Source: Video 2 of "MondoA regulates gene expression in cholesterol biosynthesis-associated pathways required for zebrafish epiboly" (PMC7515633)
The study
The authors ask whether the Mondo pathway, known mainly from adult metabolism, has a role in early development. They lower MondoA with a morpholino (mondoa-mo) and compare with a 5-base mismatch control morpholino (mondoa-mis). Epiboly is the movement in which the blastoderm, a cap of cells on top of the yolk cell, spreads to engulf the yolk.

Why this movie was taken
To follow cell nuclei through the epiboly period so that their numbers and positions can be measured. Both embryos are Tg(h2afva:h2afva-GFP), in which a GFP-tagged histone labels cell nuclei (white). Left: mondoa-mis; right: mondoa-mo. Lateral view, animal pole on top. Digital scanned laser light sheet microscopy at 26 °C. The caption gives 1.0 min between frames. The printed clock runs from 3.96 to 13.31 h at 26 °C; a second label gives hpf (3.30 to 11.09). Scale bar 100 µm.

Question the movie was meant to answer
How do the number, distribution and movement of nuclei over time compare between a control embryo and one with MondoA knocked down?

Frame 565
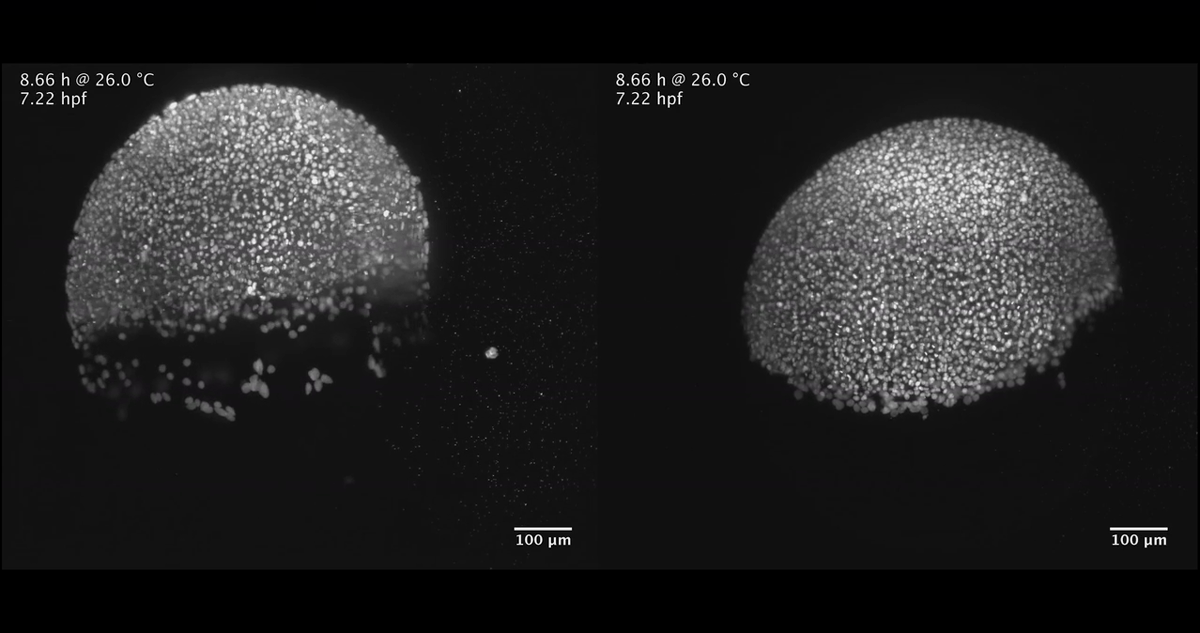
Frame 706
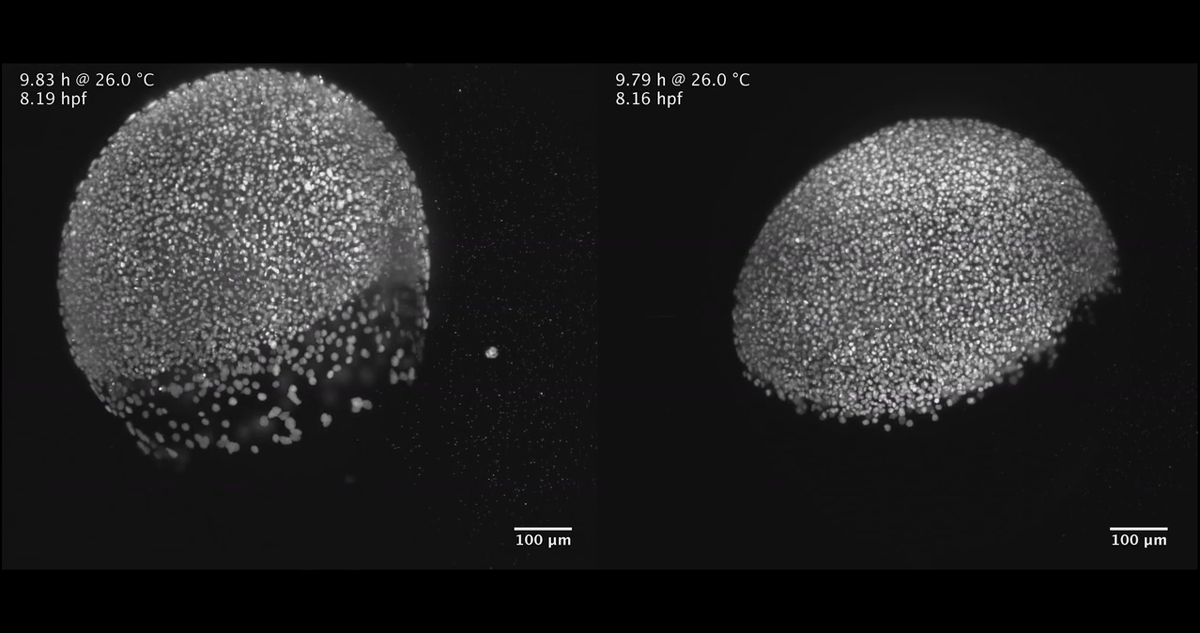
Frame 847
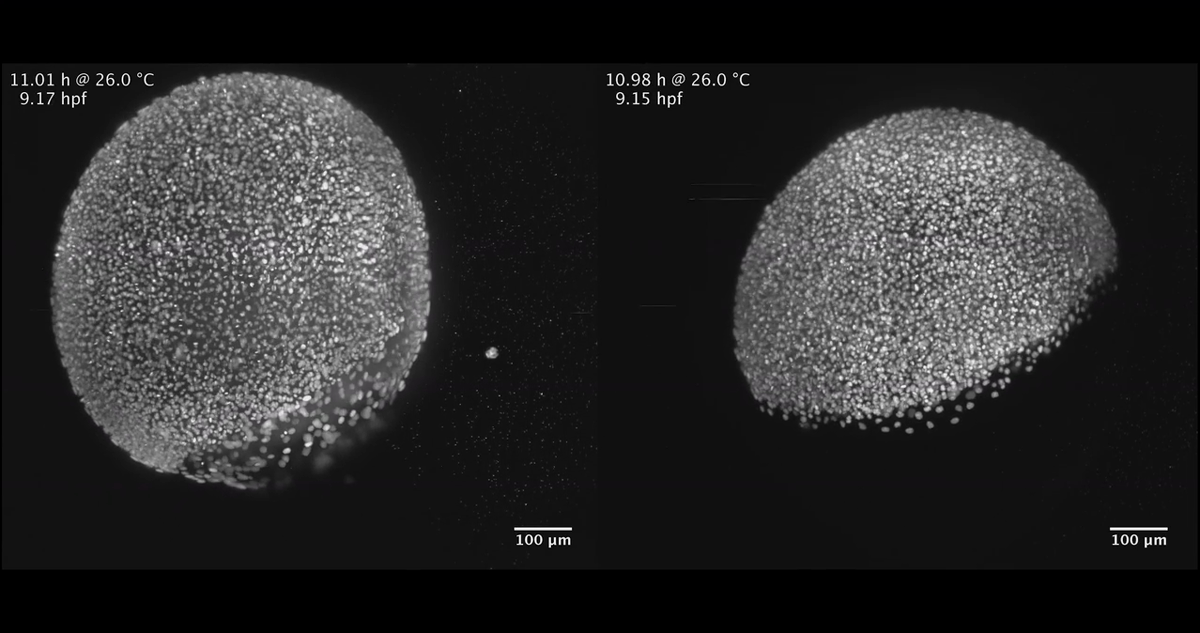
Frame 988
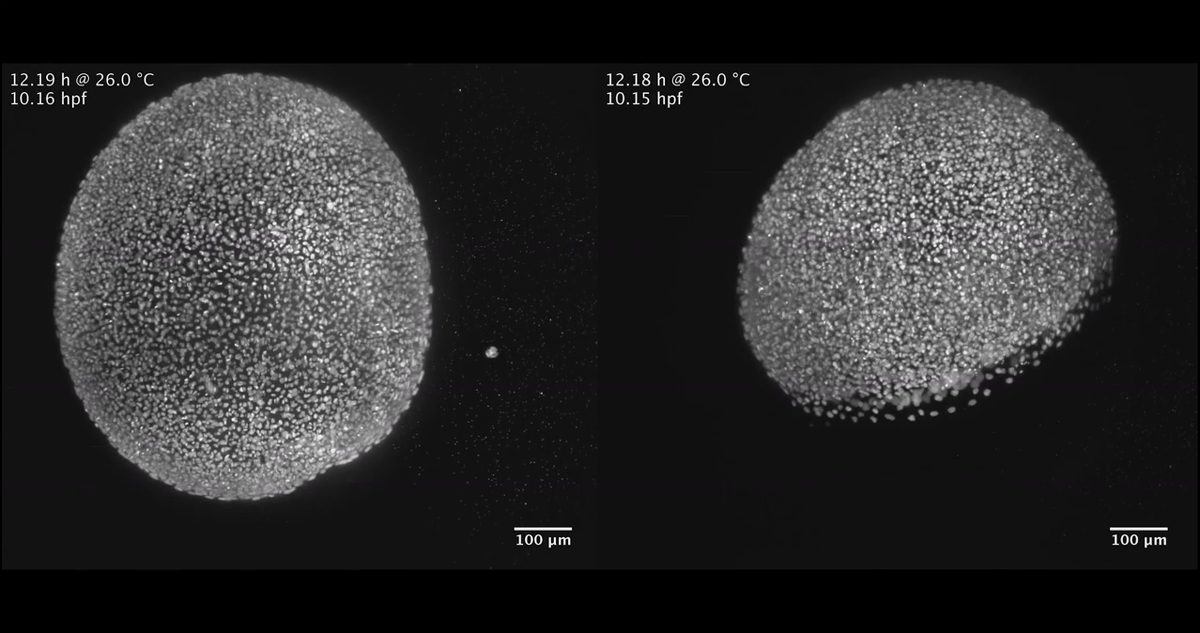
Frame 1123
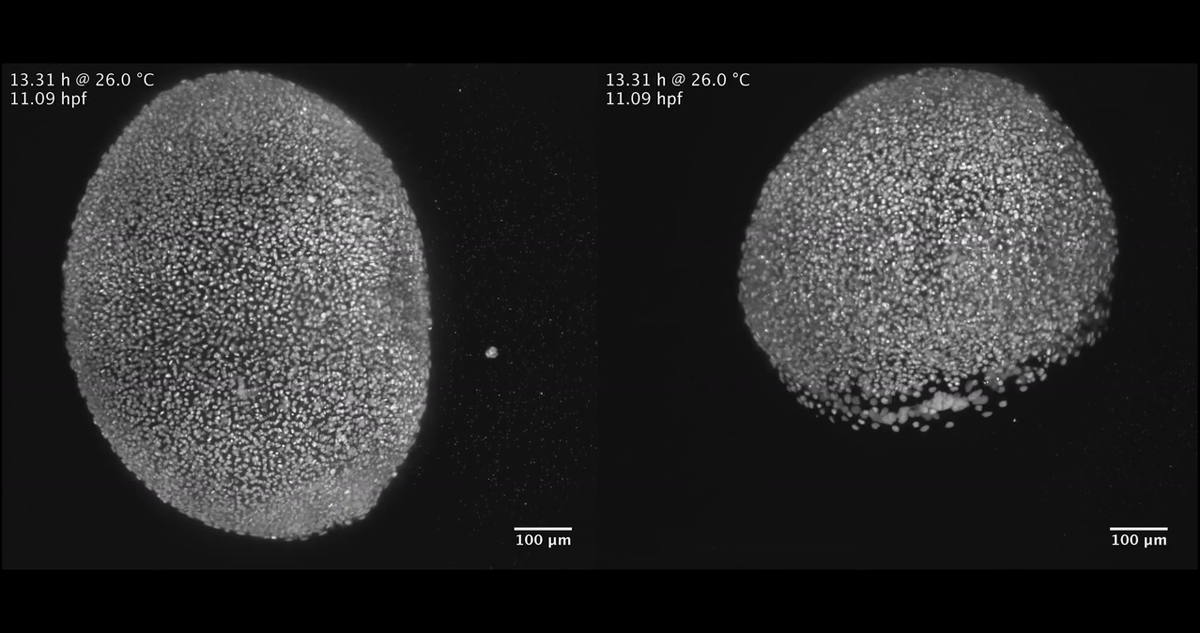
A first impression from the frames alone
Deep cells part from the margin, leaving bare yolk and a merged nuclear clump behind a single row of nuclei. Seen: from about 12.6 h a dark gap opens above a bright clump of large merged nuclei, while a loose row of single nuclei stays ahead. The row does not follow the deep cells back. Inference: the row is probably enveloping layer and the clump yolk syncytial, so the two outer layers remain attached to each other while deep cells lose their hold or retract. That makes a late adhesion or motility defect plausible in addition to weak yolk traction.

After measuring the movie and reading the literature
Outer layers advance; deep cells lag behind
Late in one MondoA-knockdown fish embryo, the surface-cell row and a clump of probable yolk nuclei move over the yolk faster than the deep cells, opening a gap that the source paper already describes as deep cells lagging behind the outer two layers.

Limits first: this is one knockdown embryo in 2D projection with no layer, membrane or death marker. Layer identity is inferred and cause is untested.

During fish epiboly three layers travel over the yolk: a surface sheet (EVL), deep cells beneath it, and the yolk's own syncytial nuclei. The first reader saw, late in a MondoA knockdown, deep cells part from the margin, leaving a nuclear clump behind a loose row.

The gap is real. Columns with a dark run rise from 55 of 112 at frame 1001 to 98 of 112 at 1121, at three thresholds alike, and front-to-lead distance from 14.5 to 54.1 um. Brightness, saturation and sideways position are stable.

The motion differs from the description. While the gap opens (1041-1123), 57 of 66 deep-cell tracks advance, median 9.9 um/h; 19 of 23 row-and-clump tracks exceed that, median 15.7. The difference is clear in two thirds of the arc but not in the left third (5 of 7, p=0.21). Retreat came earlier: in 901-951, 63 of 65 deep tracks went back and the margin went with them, so the row did follow. In 951-1001 the result is borderline. Rotation fitted to the deep cells leaves 7.0-8.8 um/h of late margin motion unexplained, under an assumed sphere. The clump is not new: large pale nuclei lead the margin at 601 and are covered, then uncovered.

Row as EVL and clump as yolk nuclei is the best reading. Video 7, the one other knockdown embryo where this could be tested, shows the same arrangement with EVL nuclei identified. A gap alone does not mean lost adhesion: the control's is larger (130.5 against 41.1 um) and closes by 901. The lateness, clustering and row-ahead order are abnormal. Adhesion or motility loss stays possible; cofilin 1 and dachsous loss look similar, while the paper reports unchanged deep-cell speed at an earlier stage.

The source paper already reports the core: EVL passes beyond yolk nuclei, deep cells lag behind both layers, and yolk nuclei cluster and break away (Fig 4 and supplement). Video 4 shows a sparse fringe below the cap. What remains new is the late back-then-forward timing and layer speeds in one arc of one embryo: small, so scored low.

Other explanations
1. Deep cells retract away (5%). For: 63 of 65 deep tracks moved animalward in 901-951, and 951-1001 hints at uncoupling. Against: the margin moved back too, and 57 of 66 deep tracks advance in 1041-1123.
2. Only cap rotation or foreshortening (7%). For: bulk motion before 1001 fits rotation or cap bulging. Against: rotation fitted to deep cells leaves 7.0-8.8 um/h of margin motion unexplained in 1041-1123 for three assumed sphere centres, against -0.4 to 1.1 in 901-951. Caveat: 2D projection, assumed sphere.
3. Clump is dying deep cells (5%). Against: large pale nuclei, present at the margin by 601, no obvious fragments in the clump; Video 7 match. No death marker.
4. EVL-deep-cell adhesion or deep-cell motility defect as contributor (about 15%, compatible with the main reading). For: similar separation in cofilin 1 and dachsous loss. Against: wider control gap; unchanged deep-cell speed (p=0.6743, Fig 3-supp 1C-E), though that is an earlier stage and does not test adhesion; YSL-targeted morpholino also arrests epiboly.
5. Terminal deterioration (3% as sole cause). For: Video 7's knockdown collapses after about frame 235-250. Against: its gap opens well before. Poor health in Video 2 is not excluded.

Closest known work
Nearest: PMC7515633 (source, opened): same knockdown, deep-cell lag, EVL beyond YSN, YSN clustering. Left as new: only the late timing and layer speeds in one arc of one embryo.
PMC3008747 (opened): cofilin 1 knockdown, EVL 2-3 cell rows ahead of deep cells, EVL-deep cleft by TEM; adhesion loss shown there, not here.
PMC2783034 (opened): aplnra knockdown, YSL nuclei decoupled from the margin; EVL not examined.
PMC12132318 (opened, preprint): dachsous mutants, increased EVL-deep separation and yolk microtubule defects.
PMC3798184 (opened): ethanol, microtubule disruption, fewer YSN beyond the EVL, deep-cell epiboly reduced.

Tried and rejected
Deep-cell retraction while the gap opens (57 of 66 advance). Rigid rotation alone. Drift, saturation, brightness. Late-formed clump. Threshold segmentation of clump nuclei failed because they merge. Video 1 zoom: rim or furrow only, not counted. Video 7's long still at 10.08 hpf is a title freeze. The front measure jumps at 1037-1049 when the gap first passes threshold, so front position is not used as retraction evidence. Results that went against me: left third not significant; 951-1001 borderline.

